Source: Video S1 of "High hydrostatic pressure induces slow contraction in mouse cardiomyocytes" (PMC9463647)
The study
The authors isolate live ventricular cardiomyocytes enzymatically from the hearts of adult male C57BL/6J mice, place them in normal Tyrode solution in the chamber of a high-pressure microscope, and record cell shape and sarcomere length at 0.1 (ambient), 5, 10 or 20 MPa, at room temperature (23–25 °C).

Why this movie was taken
It is the ambient-pressure (0.1 MPa) recording, for comparison with the pressurised cells. Imaging is bright-field with a 40× long-working-distance objective and an EMCCD camera; there is no fluorescent marker, and grey levels only show cell outline and texture. Single panel, with one cell lying lengthwise across the field. 1 frame per second, 181 frames; the printed clock (min:s) runs from 00:00 to 03:00. Playback is 25× speed. Scale bar (top left) 20 µm.

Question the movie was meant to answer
How do the length, width and overall shape of a cardiomyocyte behave over 3 min in the chamber at ambient pressure?

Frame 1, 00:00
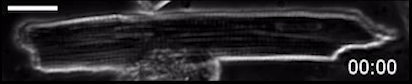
This is a single adult mouse ventricular cardiomyocyte, freed from its neighbours by enzymes and now relaxed and structurally intact. It keeps the long rod shape of a healthy cell, about 150 µm by 20 µm against the scale bar, and its stepped left end and tapered right tip are probably where intercalated discs once coupled it to other cells. Fine cross-striations and lengthwise streaks show myofibrils running end to end, with sarcomeres in register; mitochondria packed between them probably add to the streaks. An elongated oval toward the tapered end is probably a nucleus. The granular body against the lower flank is likely debris or a dead cell.

In such cells, an action potential normally opens L-type calcium channels, the sarcoplasmic reticulum releases calcium, and troponin lets myosin pull on actin; calcium reuptake then allows relaxation, with titin helping restore length. At rest, low calcium keeps most cross-bridges off. No pacing is mentioned, so the cell should stay quiescent unless calcium leaks or overloads, when waves, twitches or irreversible hypercontracture could follow.

This ambient-pressure recording tests whether the cell holds its length and width unprovoked for 3 min, so that changes in pressurised cells can be attributed to pressure. A single frame cannot yet show that stability.

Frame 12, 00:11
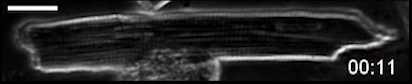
The cardiomyocyte stays relaxed over these first 11 s: both ends, the flanks and the nucleus-like oval hold their positions, and the striations show no local bunching. Its myofibrils are therefore producing no visible net shortening, which fits low resting calcium with few cycling cross-bridges, while titin and the cytoskeleton probably hold the slack length. Calcium itself is not measured here.

The steady outline argues against a sustained contracture in this interval. A spontaneous calcium wave typically travels at roughly 100 µm/s in such cells, so it would take a second or more to cross this one and should leave a moving band of shortened sarcomeres in some frame; none appears. A single brief twitch, lasting a fraction of a second, could still fall between frames taken 1 s apart. The width is also unchanged, so there is no sign of swelling, though cell depth is not visible.

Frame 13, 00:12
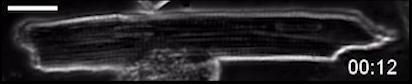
The cardiomyocyte remains at rest through this second, with no measurable shortening, but it pivots slightly as a stiff rod. The tapered tip moves about 0.3 µm toward one side while the stepped end moves about 0.3 µm toward the other, and the middle of the cell hardly moves. A tug from its own sarcomeres would draw the ends together, so a nudge from fluid, vibration or a slight turn of the image fits better.

The ends are a sensitive readout because the sarcomeres lie in series. The striations repeat about every 1.87 µm in mid-cell, so roughly 80 sarcomeres span this cell, and a loss of only 0.02 µm in each would shorten it by about 1.6 µm; no such change appears. A uniform low-level contraction is therefore unlikely at this moment, although a twitch between frames would escape. One more quiet second adds only modestly to the record.

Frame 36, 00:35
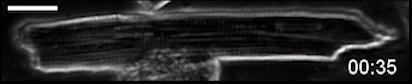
The cardiomyocyte stays quiescent for another 23 s and does not shorten. If anything it relaxes very slightly: the tapered tip and the stepped end are now about 0.2 µm farther apart than at the start, roughly 0.1% of the cell's length, while the flanks stay equally far apart. The earlier pivot has reversed, which supports a passive nudge rather than contraction.

The longer interval begins to test slower failures than a twitch. If calcium were accumulating, leak or overload should draw the ends inward and thicken the cell, and the striations should bunch. None of this occurs, so calcium pumps and sodium–calcium exchange are probably keeping resting calcium low, though calcium is not measured. An unstimulated cell uses little ATP, so half a minute of stillness says little about ATP production, only that rigor has not set in. The steady width gives no sign of swelling. Brief twitches between frames remain possible.

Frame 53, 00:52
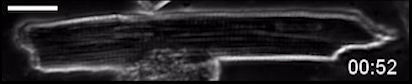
The cardiomyocyte remains relaxed for another 17 s and keeps lengthening very slowly: its ends are now nearly 0.3 µm farther apart than at the start, about 0.2% of its length. The striations stay in register and no band of shortened sarcomeres crosses the cell. One small pivot of the whole rod comes and goes at 00:42.

With roughly 80 sarcomeres in series, this gain is only about 0.004 µm in each, too little to see by eye. Its direction matters more than its size, because slow creep into contracture would pull the ends together. A few cross-bridges that cycle even at rest may be letting go, or titin and microtubules may be settling after handling; the movie cannot choose between these. Light attachment to the chamber floor could slow such creep but probably would not hide a strong contracture. The smooth flanks show no blebs, which fits an intact sarcolemma. Twitches between frames still cannot be excluded.

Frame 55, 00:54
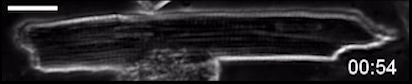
The cardiomyocyte stays relaxed through these 2 s, with no measurable change in length or width. At 00:53 it pivots briefly, the tapered tip and the stepped end swinging about 0.3 µm in opposite directions, and by 00:54 it has swung most of the way back. The end-to-end distance does not dip during the swing, so the sarcomeres show no net shortening, most simply because resting calcium is too low to activate the thin filaments.

Second-by-second sampling also shows no band of bunched striations, which argues against a calcium wave running from end to end. Waves in mouse ventricular cells travel at about 50–100 µm/s (PMC13754233), so one crossing the whole cell would need 1.5–3 s, but one starting mid-cell and spreading both ways could reach the ends in 0.75–1.5 s and might appear in only one frame. Repeated waves, as expected in a calcium-overloaded cell, would be much harder to miss.

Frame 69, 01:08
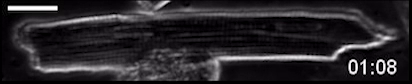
The cardiomyocyte remains quiescent for another 14 s and gains about another 0.1 µm in length, so its ends are now roughly 0.4 µm farther apart than at the start, or just under 0.3%. The striations stay in register at every moment sampled.

The nucleus-like oval adds an internal check. It has moved away from both ends, by nearly 0.3 µm from the stepped end and about 0.1 µm from the nearer tip, roughly in proportion to the cell length on each side. The lengthening is therefore shared along the cell, as slow relaxation of many sarcomeres would give; it does not come from one stretched region balancing a contracted one. Few cross-bridges are probably active anywhere along the rod.

No repeated waves or progressive shortening have appeared past the first minute, so calcium overload looks less likely, but a brief twitch between frames could still be missed.

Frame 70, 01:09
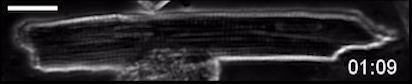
The cardiomyocyte stays relaxed through this second, with no measurable change in length or width, but it pivots slightly. The tapered tip shifts about 0.25 µm sideways and the stepped end a similar distance the opposite way, while mid-cell barely moves. That fits a passive nudge to a stiff rod, or a slight turn of the image; sarcomere shortening would pull both ends toward the middle and tend to thicken the cell.

The striations remain in register, so there is still no sign that calcium has activated the thin filaments along part of the cell. Resting cross-bridge force is probably still low, with titin and the cytoskeleton setting the resting length. One further second adds little, and it does not exclude a twitch that began and ended between the two frames.

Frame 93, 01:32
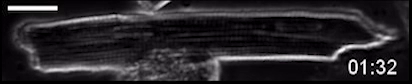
The cardiomyocyte stays quiescent for another 23 s, past the midpoint of the recording, and continues its slow lengthening: the ends are now about 0.5 µm farther apart than at the start, roughly 0.3%. The striations stay in register and the nucleus-like oval keeps its relative place between the ends. A small pivot at 01:26 comes and goes within a few seconds, as expected for a passive nudge rather than sarcomere shortening.

The gain has been nearly even since the start, about 0.3 µm per minute. A cell taking up calcium should do the opposite, so resting calcium is probably low and either steady or falling, although it is not measured. Swelling is also a poor explanation, because the flanks do not move apart. Twitches between sampled moments remain possible.

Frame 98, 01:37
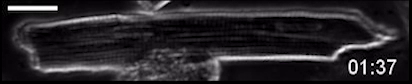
The cardiomyocyte stays relaxed for another 5 s, with no visible change in length, width or outline at any recorded second. Its tapered tip and stepped end keep their positions, and the striations remain in register, so the sarcomeres show no net shortening and calcium is probably still too low to activate the thin filaments.

The accumulating record now narrows the remaining gap, the twitch missed between frames. If a spontaneous twitch at room temperature lasts roughly 0.3–0.5 s, each one has about a one-in-three to one-in-two chance of overlapping a frame, provided it is not locked to the frame timing. A single twitch could still escape, but frequent spontaneous beating would very probably have been caught by now. The sarcoplasmic reticulum is therefore probably not releasing calcium in repeated cell-wide bursts, although small local sparks would not move the outline and cannot be judged here.

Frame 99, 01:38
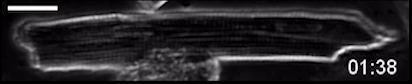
The cardiomyocyte stays relaxed through this second, with no measurable loss of length, but it makes one of its largest passive movements so far. The whole rod pivots by about 0.4°: the tapered tip swings roughly half a micrometre to one side, the stepped end swings as far to the other, and the point that stays still lies near mid-cell.

The sideways movement grows in a straight line from the middle to each end, so the cell turns without bending. Myofibrils shortening along one flank would instead curve the rod, carrying both ends to the same side of the middle, and no such curve is seen. The pivot lies beside the granular body, which may anchor the cell there, and fluid movement or vibration probably supplied the push; a slight turn of the image is also possible. Resting calcium is probably still too low for appreciable cross-bridge force, though a brief twitch between frames remains possible.

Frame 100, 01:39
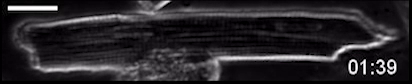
The cardiomyocyte stays relaxed through this second and swings back from its pivot, with no measurable loss of length. The tapered tip and the stepped end each return by about 0.4 µm, in opposite directions, to within about 0.15 µm of where they were at 01:37. The lower flank near the stepped end and the lengthwise streaks inside it travel together, so this is the return of the whole end rather than a new local movement.

If shortening or swelling were pushing the membrane outward, the flank should move away from the deeper myofibrils, and shortening strong enough to thicken the cell should also draw the end inward. Neither is apparent. A return within a second is what a flexible attachment or a settling vibration would give. Resting calcium is probably still too low to produce appreciable cross-bridge force.

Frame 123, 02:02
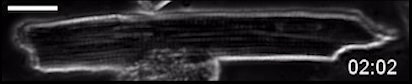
The cardiomyocyte stays quiescent for another 23 s, now past two minutes, and is about 0.7 µm longer than at the start, just under 0.5%. The striations stay in register at each moment sampled. After the pivot a minor tilt of about 0.1 µm at the stepped end remains, but no bend or bulge develops, which argues against uneven contraction.

The cell's resting place adds indirect evidence about missed twitches. A vigorous twitch often leaves a loosely attached myocyte displaced, or jostles whatever touches it, yet the cell and the granular body against its flank keep nearly the same relation. The lengthening is also smooth, without a sudden step. Strong unseen twitches are therefore somewhat less likely, although a firmly attached cell could relax back to the same place. The slow gain with no widening fits a rod relaxing at nearly constant volume, probably with low resting calcium.

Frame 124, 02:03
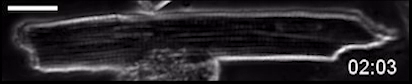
The cardiomyocyte stays relaxed through this second, with no visible change in length, width or outline. Its tapered tip does not show even the small sideways offset seen at some earlier moments, and the margins that meet there keep the same angle.

The tip is a useful place to look for early failure. Separation from neighbours tears or strips the junctional membrane at the cell ends, which then probably reseals. If calcium were leaking in there, the nearest sarcomeres would be expected to shorten first, blunting and rounding the tip before the rest of the cell. The tip stays sharp, so there is no sign of local contracture, and the membrane there is probably sealed well enough for calcium pumps and sodium–calcium exchange to keep up. A small leak that they fully offset would not show, and one second adds little to the evidence.

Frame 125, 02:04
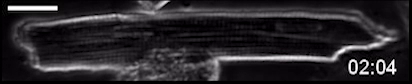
The cardiomyocyte stays relaxed through this second, with no measurable change in length or width, but it pivots again as a stiff rod. Its tapered tip swings about 0.4 µm sideways and the stepped end about 0.4 µm the opposite way, a turn of roughly 0.3°, while mid-cell stays almost still. The turn has the same sense and the same centre as at 01:38, which points to one repeated passive cause, such as vibration or fluid movement of a cell held near its middle.

The tip's margins keep their spacing, so it is not thickening, as it should if its sarcomeres were shortening at nearly constant volume, and it is not swelling visibly. The sideways movement again grows evenly from the middle to each end, so no bend from uneven myofibril tension is detectable. Resting calcium is probably still too low to activate the thin filaments appreciably.

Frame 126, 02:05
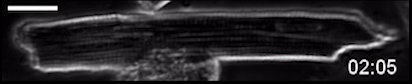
The cardiomyocyte stays relaxed through this second and swings most of the way back from its pivot, with no measurable change in length or width. Its tapered tip and stepped end each return by roughly 0.3 µm, in opposite directions, leaving about 0.1 µm of the turn. Both margins at the tip move together, and the striations remain in register.

A quick return would not by itself exclude contraction, because a weak local twitch could also relax within a second as the sarcoplasmic reticulum takes calcium back up. The stronger evidence is that neither end drew inward nor thickened during the swing, and that the two ends moved in opposite directions about a still middle. A passive nudge remains the simplest explanation, and resting calcium is probably still too low for appreciable cross-bridge force. A twitch between frames could still be missed.

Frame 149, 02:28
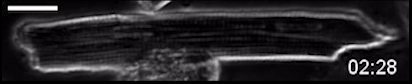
The cardiomyocyte stays relaxed for another 23 s and lengthens slightly further, its ends now more than 0.8 µm farther apart than at the start, or about 0.5%. The flanks do not move apart, so nearly two and a half minutes have passed without net sarcomere shortening or visible swelling.

This quiet probably also has an electrical basis. In healthy ventricular myocytes, the inward-rectifier potassium current holds the resting membrane near −80 mV, keeping L-type calcium channels closed. Without stimulation or a large spontaneous calcium release, such a cell has little reason to fire. Membrane voltage is not recorded here, and because no stimulus is mentioned, stillness does not prove that the cell remains excitable. Time in the chamber alone has so far brought only a slow, very small relaxation, although a brief twitch between frames could still be missed.

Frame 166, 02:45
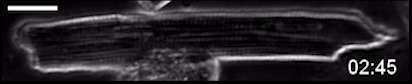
The cardiomyocyte stays relaxed for another 17 s and is now nearly 1 µm longer than at the start, about 0.6%. The tip's margins keep their angle and the striations stay in register, so there is still no net sarcomere shortening.

The width helps explain that gain. The flanks are, if anything, closer together by less than 0.1 µm, at most 0.5%, where swelling would move them apart. A rod that lengthens by 0.6% at constant volume should narrow by about 0.3%, so the two changes fit gentle relaxation without measurable water uptake, though depth is not visible. Tyrode solution is normally close to isosmotic, and the sodium–potassium pump, though slower at room temperature, probably offsets ion leak over minutes. With 15 s left, no contracture has begun, although a brief twitch between frames could still be missed.

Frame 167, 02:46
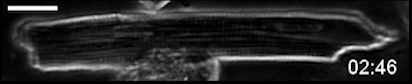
The cardiomyocyte stays relaxed through this second, with no measurable loss of length, and pivots about 0.4°, as far as at any earlier moment. Its tapered tip and stepped end swing about half a micrometre in opposite directions while mid-cell stays almost still, so the rod turns without detectable bending, and a passive nudge remains the simplest reading.

A kink in the lower margin gives a local check on the last few sarcomeres. It lies about 8 µm from the bright crossing of the margins at the tip, a span of roughly four sarcomeres, and that distance is unchanged within about 0.2 µm. A typical twitch shortening of 5–10% would bring the two closer by about 0.4–0.8 µm, so strong local contraction at this end is unlikely at this moment, although a shortening of 2–3% would escape. Resting calcium is probably still too low for appreciable cross-bridge force.

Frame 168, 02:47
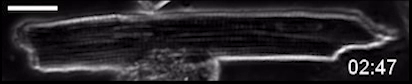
The cardiomyocyte stays relaxed through this second and swings back from its pivot, with no measurable change in length or width. Its tapered tip and stepped end each return by nearly half a micrometre, in opposite directions. Both margins and the kink travel with the tip, so the last few sarcomeres are carried along together, with no measurable thickening or shortening.

Points only 8 µm apart could not tell a rigid turn from a shallow bend, but the two ends can: a bend would carry both to the same side of the middle, whereas they moved to opposite sides and came back together. Uneven pull by myofibrils along one flank is therefore unlikely, and a nudge from fluid or vibration, or a slight turn of the image, fits better. Resting calcium is probably still too low for appreciable cross-bridge force.

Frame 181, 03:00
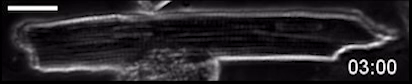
The cardiomyocyte stays relaxed through the final 13 s and ends the recording as a long rod of nearly unchanged shape, but about 1 µm (0.6–0.7%) longer than it began. The stepped end has moved outward by about 0.6 µm and the tapered tip by about 0.4 µm, at a nearly even rate throughout, and the width is the same or less than 0.1 µm smaller. Shared among roughly 80 sarcomeres, that is about 0.012 µm in each, and the mid-cell striation spacing of about 1.87 µm rises by a similar small amount.

For this cell, three minutes at ambient pressure therefore caused no shortening, no swelling and only a faint relaxation. Resting calcium was probably too low for appreciable cross-bridge force, and a few resting cross-bridges letting go, or titin and microtubules settling, could explain the gain; neither calcium nor force was measured.

A sustained shortening in a pressurised cell would be hard to blame on time in the chamber alone, though one cell cannot show how much cells vary. Isolated twitches between frames remain possible, and excitability was not tested.

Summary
This enzymatically isolated adult mouse ventricular cardiomyocyte stayed relaxed from 00:00 to 03:00. It kept its rod shape, about 150 µm by 20 µm, and its striations stayed in register. In such cells, calcium entry normally triggers calcium release from the sarcoplasmic reticulum, troponin exposes actin to myosin, and sarcomeres in series shorten the cell. Calcium reuptake then allows relaxation. No stimulus is mentioned here, and resting calcium was probably too low for appreciable cross-bridge force.

The cell did not shorten at any recorded moment. It lengthened very slowly and evenly instead: its ends were about 0.3 µm farther apart by 00:54, 0.55 µm by 01:38 and 1.0 µm by 03:00, or 0.6–0.7% in all. The whole rod also pivoted briefly by up to about 0.4° (00:12, 00:53, 01:09, 01:38, 02:04 and 02:46), its two ends swinging in opposite directions about a still middle and swinging mostly back within a second or so. That fits a nudge from fluid or vibration, or a slight turn of the image, and not contraction or bending. No contracture, blebbing, repeated calcium waves or visible swelling appeared. Calcium, voltage and force were not measured, and an isolated twitch between frames could have been missed.

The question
At ambient pressure, this cell's length, width and overall shape stay nearly constant over 3 min. By eye nothing changes; measured closely, the length rises by about 1 µm (0.6–0.7%) and the width stays the same or falls by less than 0.1 µm (0.5%). Comparing 00:00 with 03:00 shows this most directly. The drift is in the opposite direction to contraction.

The movie answers clearly for sustained changes in this cell's outline. It answers only partly for brief events, because frames are 1 s apart, and for volume, because depth is not visible. The granular body also hides part of one flank. One cell cannot show variation between cells, or by itself what pressure does.

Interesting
First, the slow lengthening is spread along the cell and comes without widening, so it looks like gentle relaxation at constant volume, not swelling. In other work on mouse cardiomyocytes, blocking cross-bridges raises the resting sarcomere length (PMC13505484), so a few active cross-bridges letting go is one possible cause; settling of titin and microtubules, or a change of tilt, are others. I am confident of the lengthening in this cell, not its cause or generality. Repeating it in more cells, with a cross-bridge inhibitor, would help.

Second, one elongated nucleus-like oval, about 18 µm long, is visible toward the tapered end, whereas around 90% of mouse cardiomyocytes are binucleate by two weeks after birth (PMC7237397). The cell could be mononucleate, or a second nucleus could be out of focus or hidden beside the granular body. I am unsure; a DNA dye and a focus series would decide.

Third, the cell shows no repeated spontaneous contraction after isolation. This could reflect a stable resting potential and low sarcoplasmic reticulum leak, but also lost excitability. I am confident of the absence of repeated contraction, not its cause. Field pacing, fast calcium imaging and a caffeine pulse would distinguish these.

